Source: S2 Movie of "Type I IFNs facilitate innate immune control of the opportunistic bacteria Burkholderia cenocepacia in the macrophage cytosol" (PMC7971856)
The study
The authors infect macrophages and mice with the opportunistic, Gram-negative bacterium B. cenocepacia (Bc), which can live inside macrophages, and test what type I interferon signalling does during infection.

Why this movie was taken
It accompanies a live-cell imaging time course of bacterial load. Immortalized mouse bone marrow-derived macrophages (iBMDMs) were infected with Bc strain J2315 expressing dsRed, at about one bacterium per cell (MOI 1). Left panel: wild type (WT). Right panel: Ifnar1-/-, lacking a chain of the type I interferon receptor. Red: dsRed bacteria. Blue: nuclear stain (Hoechst 33342 according to the methods). Antibiotics used to kill extracellular bacteria were removed at 3 h. Imaged with a 20x objective every 30 min from 3 h to 23.5 h after infection. The red number at lower right of each panel (1 to 42) appears to be the time-point number, not hours; the file has more frames than time points, so some repeat or blend. No scale bar is visible in the frames supplied.

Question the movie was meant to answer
How does the bacterial signal change over the infection, and does it differ between the two genotypes, and if so, when?

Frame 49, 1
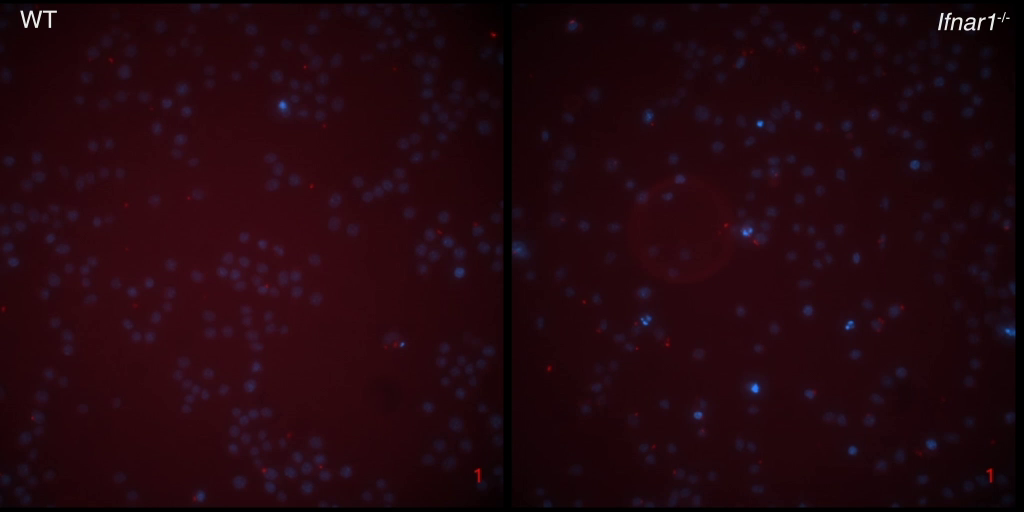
Macrophages engulf *B. cenocepacia* into phagosomes that would normally acidify and fuse with lysosomes; in other work, this bacterium delays that maturation and can replicate inside the cell (PMC3296584). Infected macrophages also sense bacterial products and secrete type I interferon, which signals through the IFNAR1/IFNAR2 receptor and STAT1/STAT2 to switch on antimicrobial and inflammatory genes in the same cell and its neighbours. Ifnar1-/- cells can still make interferon but cannot respond to it, so the comparison asks whether that response restrains the bacteria or helps them.

At 3 h the infection is sparse in both genotypes but not equal: dsRed appears as small isolated puncta, roughly twice as many in Ifnar1-/- as in WT, while most nuclei have no bacteria near them. The puncta are probably single bacteria or small groups inside cells that survived the antibiotic, although no membrane marker proves it. Most nuclei are round, dim and evenly stained, so the monolayers look largely intact. A few are bright and condensed or broken into lumps, suggesting dying cells; these too are more frequent among the Ifnar1-/- cells. Both starting differences matter for any later comparison. The diffuse dsRed-channel haze, stronger in WT, and the large ring are background, so bacterial load should be judged from the puncta.

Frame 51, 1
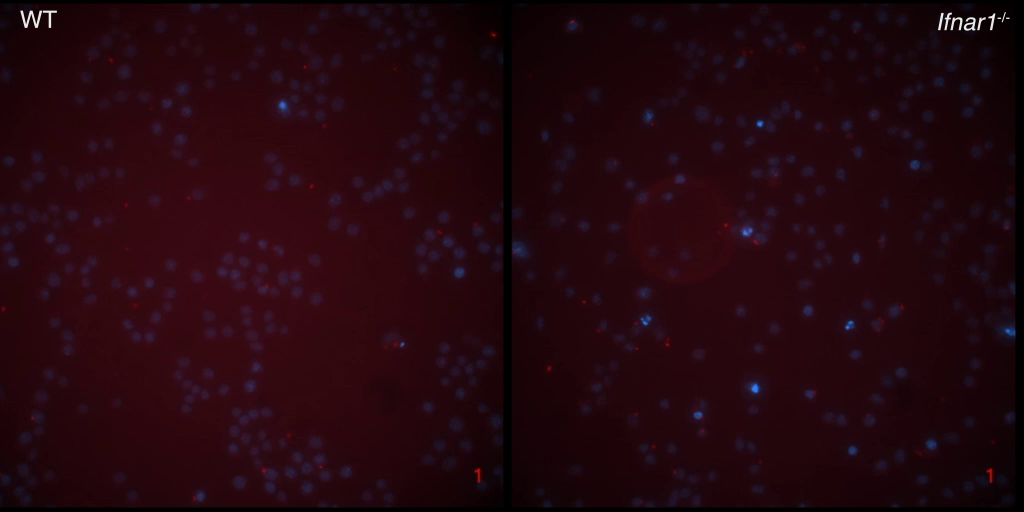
Both macrophage populations are still at the 3 h starting point. The clock has not advanced and every nucleus and dsRed punctum is unchanged, so this is the same time point repeated. It says nothing about whether the bacteria are static, growing or being killed.

The repeat does help define the baseline. Some fragmented nuclei have bacteria close by, such as the lobed nucleus near the ring in the Ifnar1-/- cells and the small bright DNA body beside a row of puncta in WT. Other condensed nuclei have no visible bacteria, so early death does not simply track bacterial load; handling stress or differences between the cultures could contribute. One bright Ifnar1-/- punctum lies well away from any nucleus, so it may be in a cell's outlying cytoplasm, on debris or outside cells. Total dsRed signal is therefore not strictly intracellular load.

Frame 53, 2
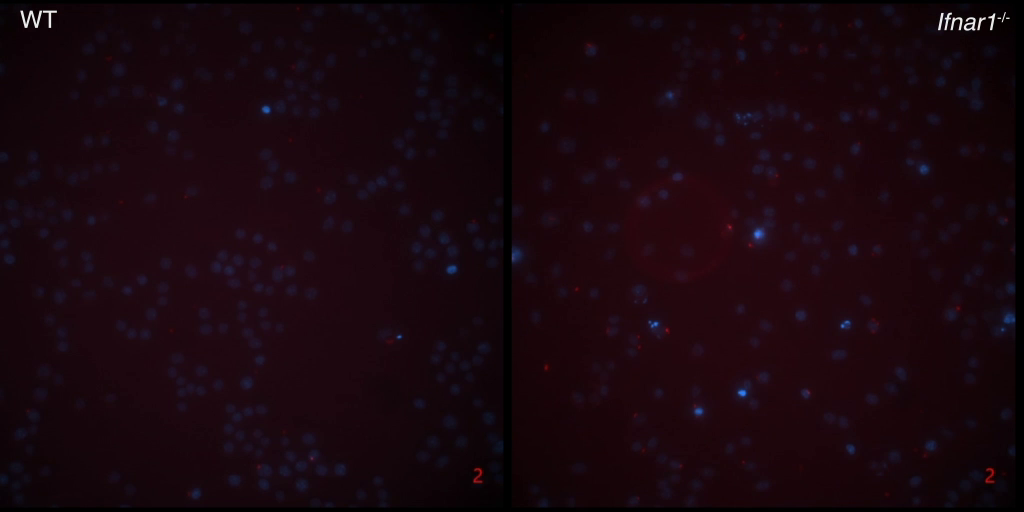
Over this first half hour, bacterial load shows no clear change in either genotype: dsRed remains sparse small puncta, with no growing clusters. Thirty minutes is probably too short for much intracellular replication, and any interferon response would still be building. The drop in diffuse signal, strongest in WT, is background and not bacterial killing; Hoechst is also dimmer there.

Most WT nuclei keep their shape and neighbours. Some puncta shift relative to nearby nuclei, probably as macrophages move or carry bacteria within them, though half-hour sampling makes individual matches uncertain.

Nuclear change is more evident in Ifnar1-/- cells. A scatter of small, bright DNA bodies now lies near where a compact bright nucleus sat, consistent with late-stage nuclear fragmentation. The lobed nucleus beside the ring looks more like a single bright mass, with puncta still next to it. Dying cells therefore remain more frequent in Ifnar1-/-, but this extends the starting difference and cannot yet be attributed to lost interferon signalling.

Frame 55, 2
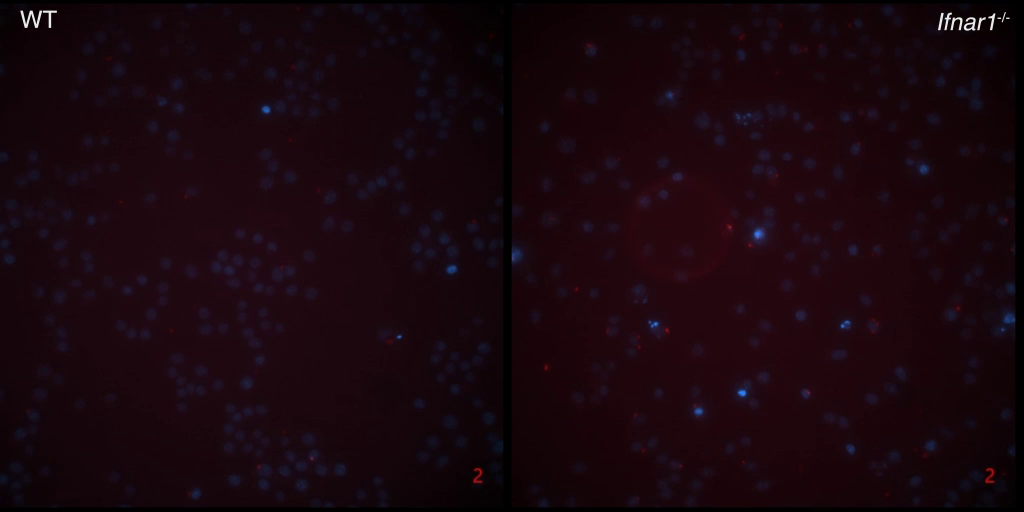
Both macrophage populations are still at 3.5 h. The clock has not advanced, and the nuclei and dsRed puncta keep their shapes and positions, so this repeated time point gives no information about bacterial growth, killing or further cell death.

The Ifnar1-/- cells do show that infection and nuclear collapse are not tightly linked at this stage. One evenly stained, apparently intact nucleus has several puncta around its edge, most simply explained by one living macrophage carrying several bacteria in the cytoplasm around its nucleus. Its neighbour's nucleus has broken into bright lumps with no obvious bacteria beside it. The first cell may have taken up several bacteria, since MOI 1 is only an average, or a few may have divided before imaging began. The second could have died from stress or from bacteria too dim to see. Cells like the first are the ones to follow for replication.

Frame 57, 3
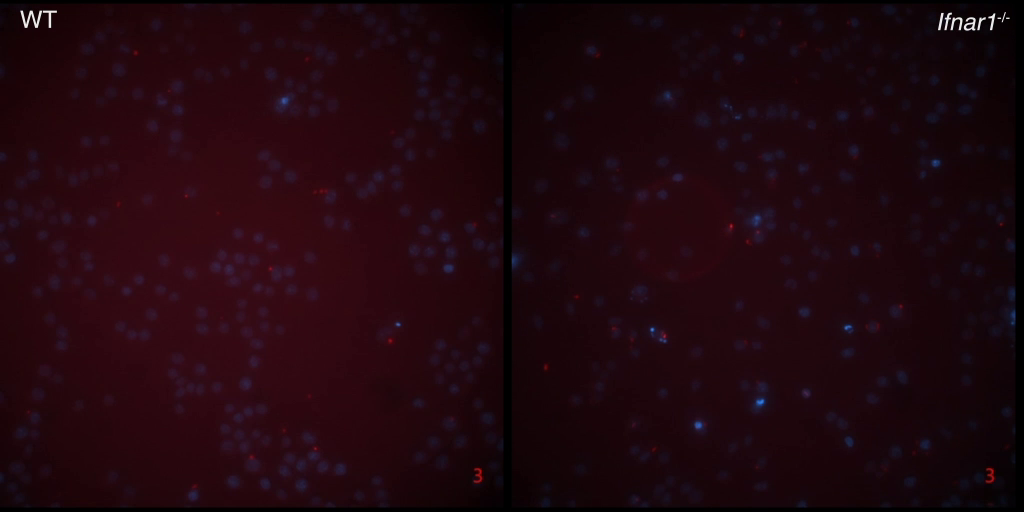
Bacterial load still shows no clear net rise at 4 h in either genotype. The most notable local change is in WT, where three dsRed puncta now line up beside an intact-looking nucleus that had one faint punctum nearby at 3.5 h. Two divisions in 30 minutes would be unusually fast for this bacterium inside a macrophage, so bacteria moving with the cell or coming into focus are more likely. The WT haze has risen again, supporting the view that its earlier fall was not bacterial killing; the brighter puncta there need the same caution.

Dying cells continue to change. In Ifnar1-/-, the bright nucleus beside the ring is dimmer and two-lobed, with puncta still close by; it may be breaking up, or a loosely attached dying cell may have tipped or left focus. The scattered DNA bodies elsewhere are fewer, consistent with dispersal or uptake by neighbours. The multiply infected cell keeps its nucleus and puncta, and its fragmented neighbour still has no visible bacteria. A different lumpy nucleus, below the ring, now has dsRed among its lumps. No genotype difference in bacterial growth is evident yet.

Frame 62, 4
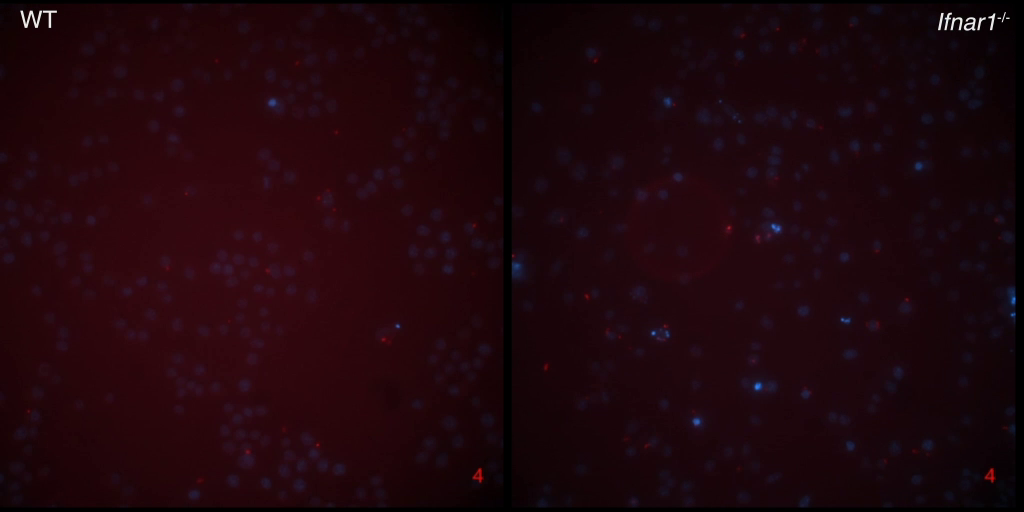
At 4.5 h neither genotype shows a convincing rise in bacterial load, and dsRed is still scattered puncta rather than expanding clusters. In WT, the row of three puncta has loosened into a scatter around the nearby nuclei, which fits bacteria carried within moving macrophages better than a growing chain. The bacteria beside the small condensed DNA body now spread along the edge of a dim nucleus, probably another infected cell next to the dying one. In Ifnar1-/-, a few more puncta are visible in places, but this could be movement or focus as easily as division. The multiply infected cell keeps its rim of puncta and intact nucleus, so carrying several bacteria has not yet visibly damaged it.

The bright nucleus beside the ring is a compact, lobed mass again, slightly displaced, which makes a dying cell shifting or briefly leaving focus likelier than breakup.

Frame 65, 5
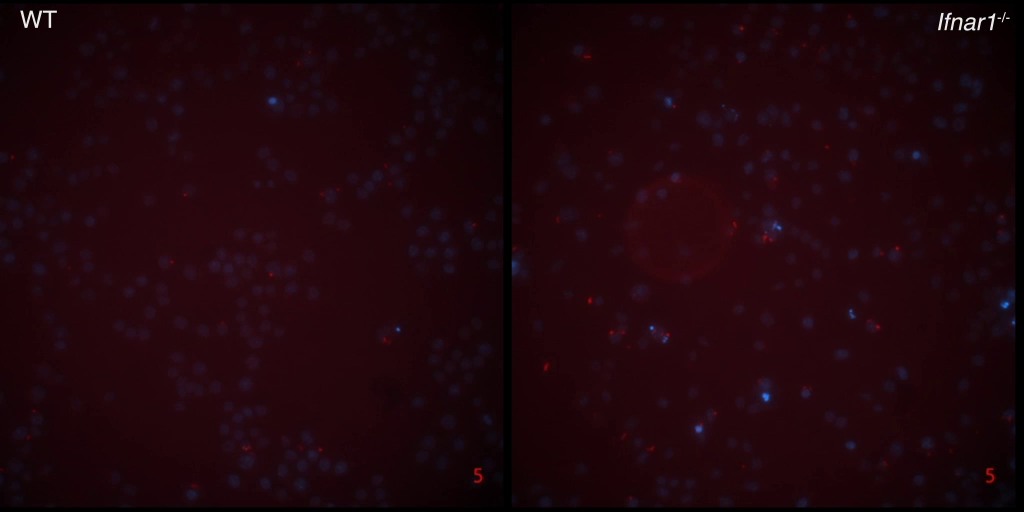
At 5 h the Ifnar1-/- cells show more and brighter dsRed puncta, notably beside the lobed nucleus next to the ring and around the multiply infected cell. This could be early replication, but the background in that channel rose there too, making faint bacteria easier to see, so a genotype difference is not yet established. WT bacteria remain sparse, with several puncta keeping their places beside the same nuclei.

One uninfected-looking WT macrophage appears to have divided: its DNA was a narrow bar at 4.5 h, like a metaphase plate seen edge-on, and two small nuclei now lie on either side of that position. These immortalized cells are therefore probably still cycling, and growing cell numbers can lower bacteria per cell without any killing.

The fragmented neighbour of the multiply infected Ifnar1-/- cell has drifted away from it and still shows no bacteria, whereas the lumpy nucleus below the ring keeps dsRed among its lumps. Nuclear collapse and visible bacteria therefore still do not match simply.

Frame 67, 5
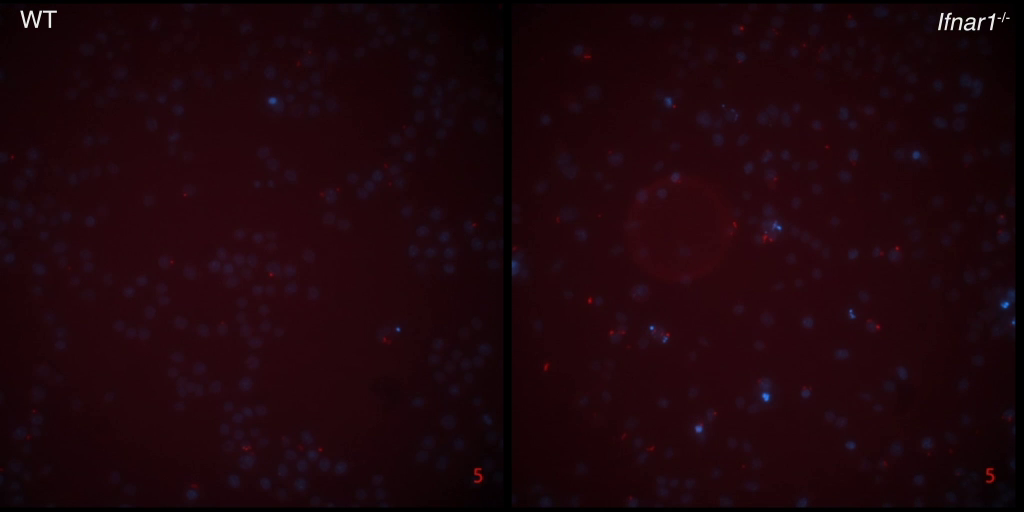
Both macrophage populations are still at 5 h: the clock has not advanced, and the nuclei and dsRed puncta keep their positions. This repeat therefore cannot show whether the brighter Ifnar1-/- puncta reflect replication.

It does show what most infected WT cells look like at this stage. Bacteria sit singly or in twos and threes beside round, evenly stained nuclei, so carrying a few has not visibly damaged these cells. The most brightly condensed WT nucleus has no clear puncta next to it and lies against a dim nucleus of normal size. It is probably a dying cell resting on a living neighbour or being engulfed by it, as macrophages commonly clear dead cells, but without a membrane marker simple overlap is just as possible. The paired small nuclei still fit recent division, although a single time point after the split cannot confirm it.

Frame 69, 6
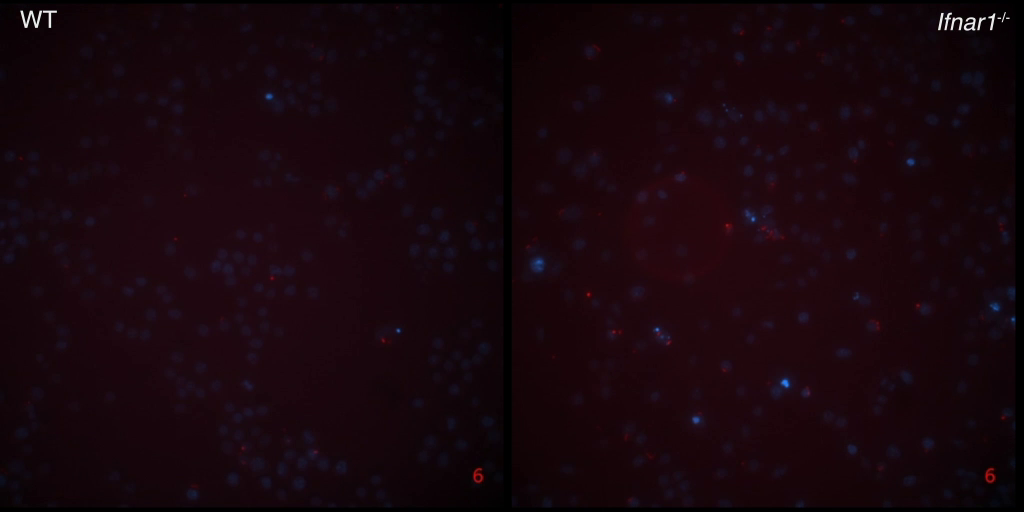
Bacterial load still shows no sustained rise at 5.5 h. Most Ifnar1-/- puncta, including those around the multiply infected cell, are fewer or dimmer as the background falls, so the brightening at 5 h was probably at least partly background and not replication. The exception is beside the ring, where dsRed has spread into a loose patch of small puncta while the nearby dying nucleus has shifted and split into separate lumps. Bacteria dispersing as their host cell breaks down would explain this, as could movement or division.

WT bacteria remain few and mostly keep their host nuclei. One punctum has shifted in the same direction as its neighbouring nucleus, as expected if a migrating macrophage carries it. Another WT nucleus has condensed from a round shape into a bright bar, probably a metaphase plate, and the earlier pair remains as two separate nuclei. Both strengthen the case that these cells are cycling.

Several condensed Ifnar1-/- nuclei have moved farther than intact neighbours, suggesting dying cells are loosely attached.

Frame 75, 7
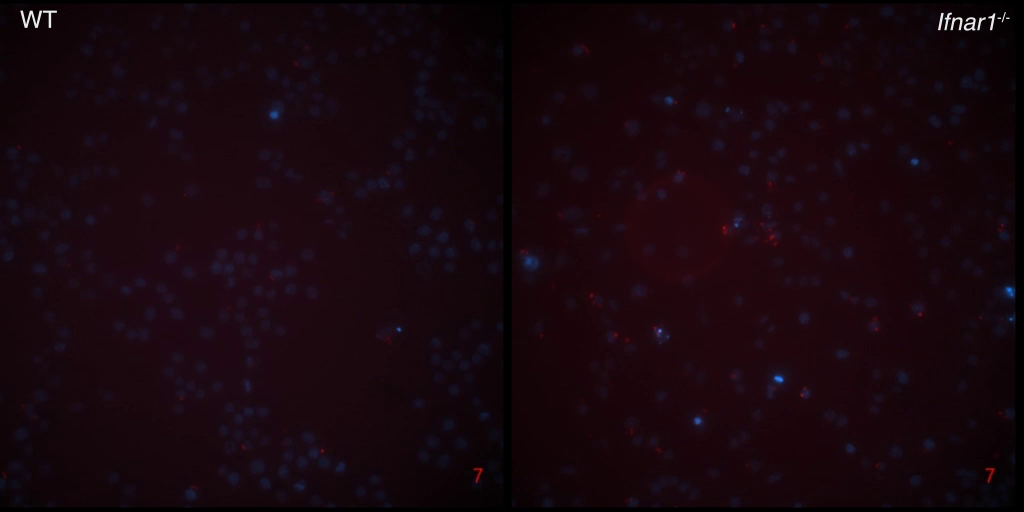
At 6 h the Ifnar1-/- cells hold a stable to slightly larger set of visible bacteria, while several WT puncta have dimmed, but this is not yet a convincing difference in growth. In WT, the distinct bacteria beside the small condensed DNA body have become a faint diffuse patch. Bacterial lysis releasing dsRed could do this, but so could a focus shift, and another bright WT nucleus looks softer and broader too. Other WT puncta persist beside their nuclei. The WT nucleus that formed a bright bar at 5.5 h is still a bar, as a cell held at metaphase would look.

In Ifnar1-/-, the loose patch near the ring has regrouped into brighter, tighter puncta as the neighbouring DNA lumps moved away, so these bacteria probably belong to a different cell from the dying one. Elsewhere, a punctum has shifted around its nucleus from one side to another, consistent with transport inside a living macrophage.

A very bright, lobed Ifnar1-/- nucleus is now a smooth, somewhat elongated body, about one and a half times as long as wide. A rotating dying nucleus fits best; a metaphase plate is possible but would usually be narrower.

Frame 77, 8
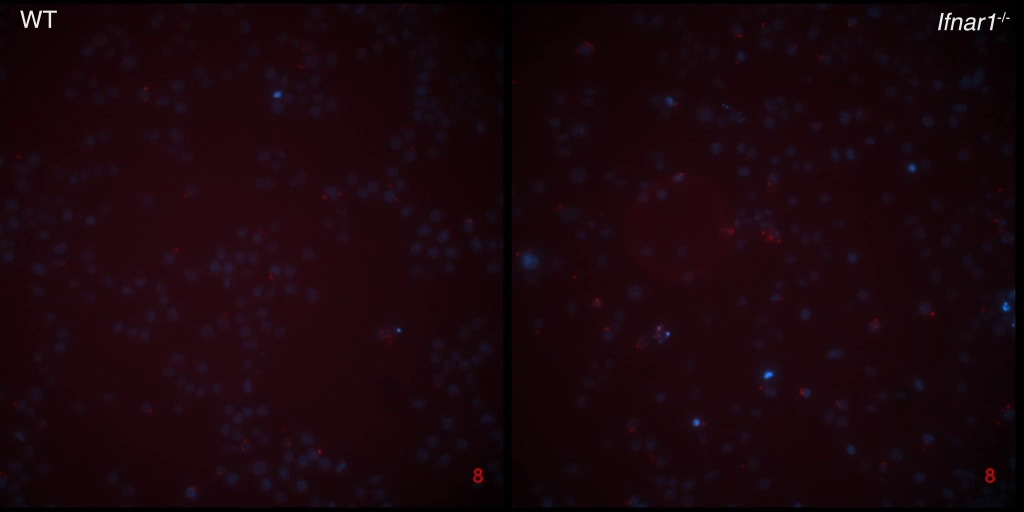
At 6.5 h the WT macrophages still carry most of the bacteria that seemed to fade at 6 h: dsRed puncta are distinct again beside the same nuclei, including next to the small condensed DNA body. The faint patch there was therefore probably a focus or background effect, not bacterial lysis. Several WT puncta have kept their host nuclei for an hour or more without visibly enlarging, which suggests bacteria persisting inside cells with little net growth.

The Ifnar1-/- cells show no general rise either. Beside the ring, one cluster of bacteria remains compact and bright while another has blurred, and the adjoining DNA lumps have dimmed into small scattered bodies, probably a dying nucleus breaking up. Elsewhere, the bright elongated nucleus has shifted but kept its shape, a single compact mass with no separated daughter nuclei, so death now looks somewhat likelier than mitosis.

In WT, the condensed nucleus has shifted from one side of its dim neighbour to the other while the neighbour barely moved, as expected of a dying cell loosely attached to, or handled by, a living macrophage.

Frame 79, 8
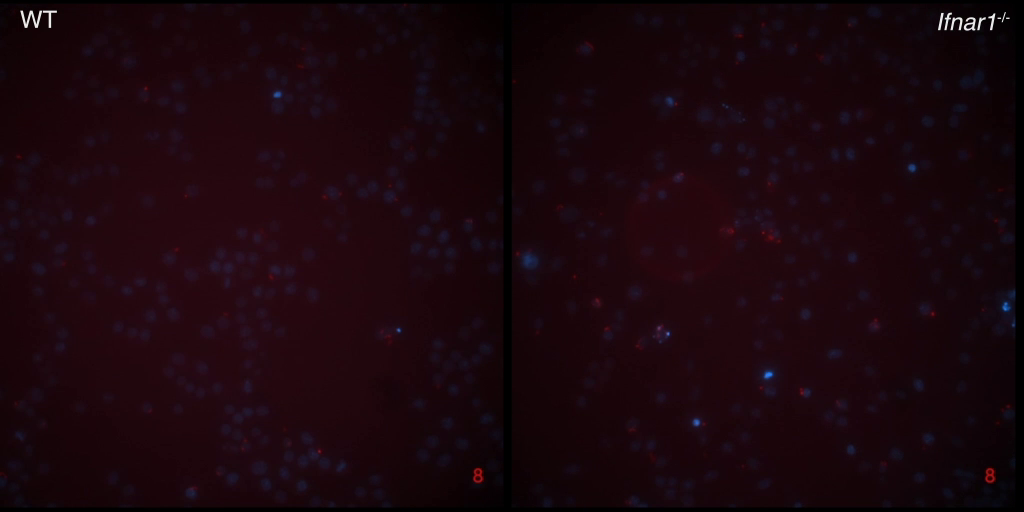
Both macrophage populations are still at 6.5 h. The clock has not advanced, and nuclei and dsRed puncta keep their shapes and positions, so this repeat gives no evidence of bacterial growth, killing or further cell death.

It does show how unevenly the Ifnar1-/- cells carry the infection. Most nuclei have no visible bacteria and several have one or two puncta, while the brightest dsRed is in the two clusters beside the ring, on either side of the small DNA bodies. One or a few heavily loaded cells could therefore dominate a whole-field signal, through either uneven uptake or local replication.

Death and bacterial load still do not match simply. One fragmented nucleus has dsRed among its DNA lumps, whereas a bright, rounded nucleus elsewhere has none visible beside it. Bacteria may contribute to some deaths, but other causes, or bacteria too dim to see, remain possible.

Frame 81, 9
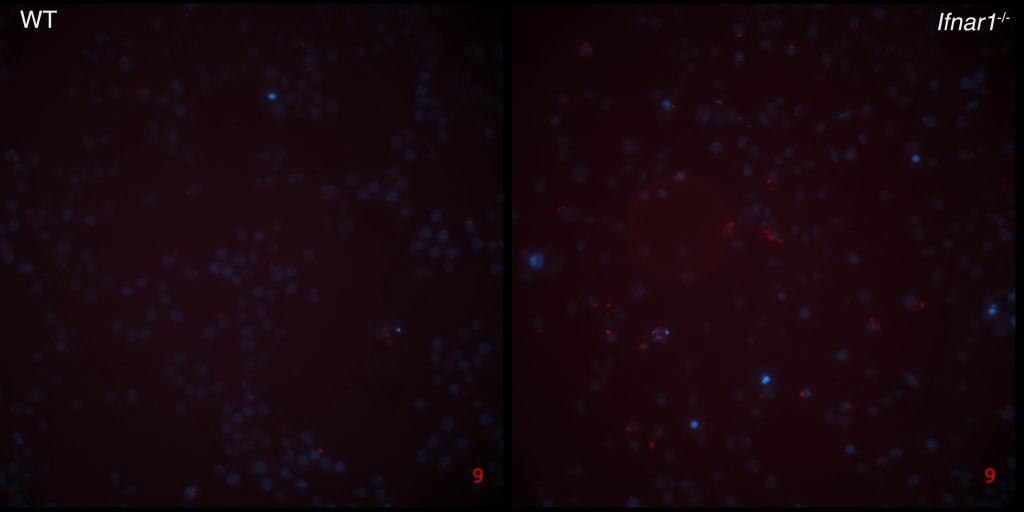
At 7 h dsRed puncta look more distinct in several Ifnar1-/- cells, while most WT puncta have dimmed but stay with their host nuclei. This could be an early divergence, but WT background fell too, so neither replication nor killing is established. In WT, one bacterium or small group has shifted from one side of a nearly stationary nucleus to the other, consistent with transport within a living macrophage.

In Ifnar1-/-, one of the two clusters beside the ring stays compact and bright as the DNA bodies between them fade further, so those bacteria persist through nearby nuclear breakup. Elsewhere, several puncta surround an intact-looking nucleus, suggesting another multiply infected cell.

The elongated bright Ifnar1-/- nucleus is now a more rounded, lobed mass without separated daughters, strengthening the case for death. By contrast, the WT nucleus that had stayed a bar from 5.5 h has become two small separate bodies. After an apparent metaphase this is more likely division than fragmentation, although they separated roughly along the bar and not across it, so the spindle would have had to turn.

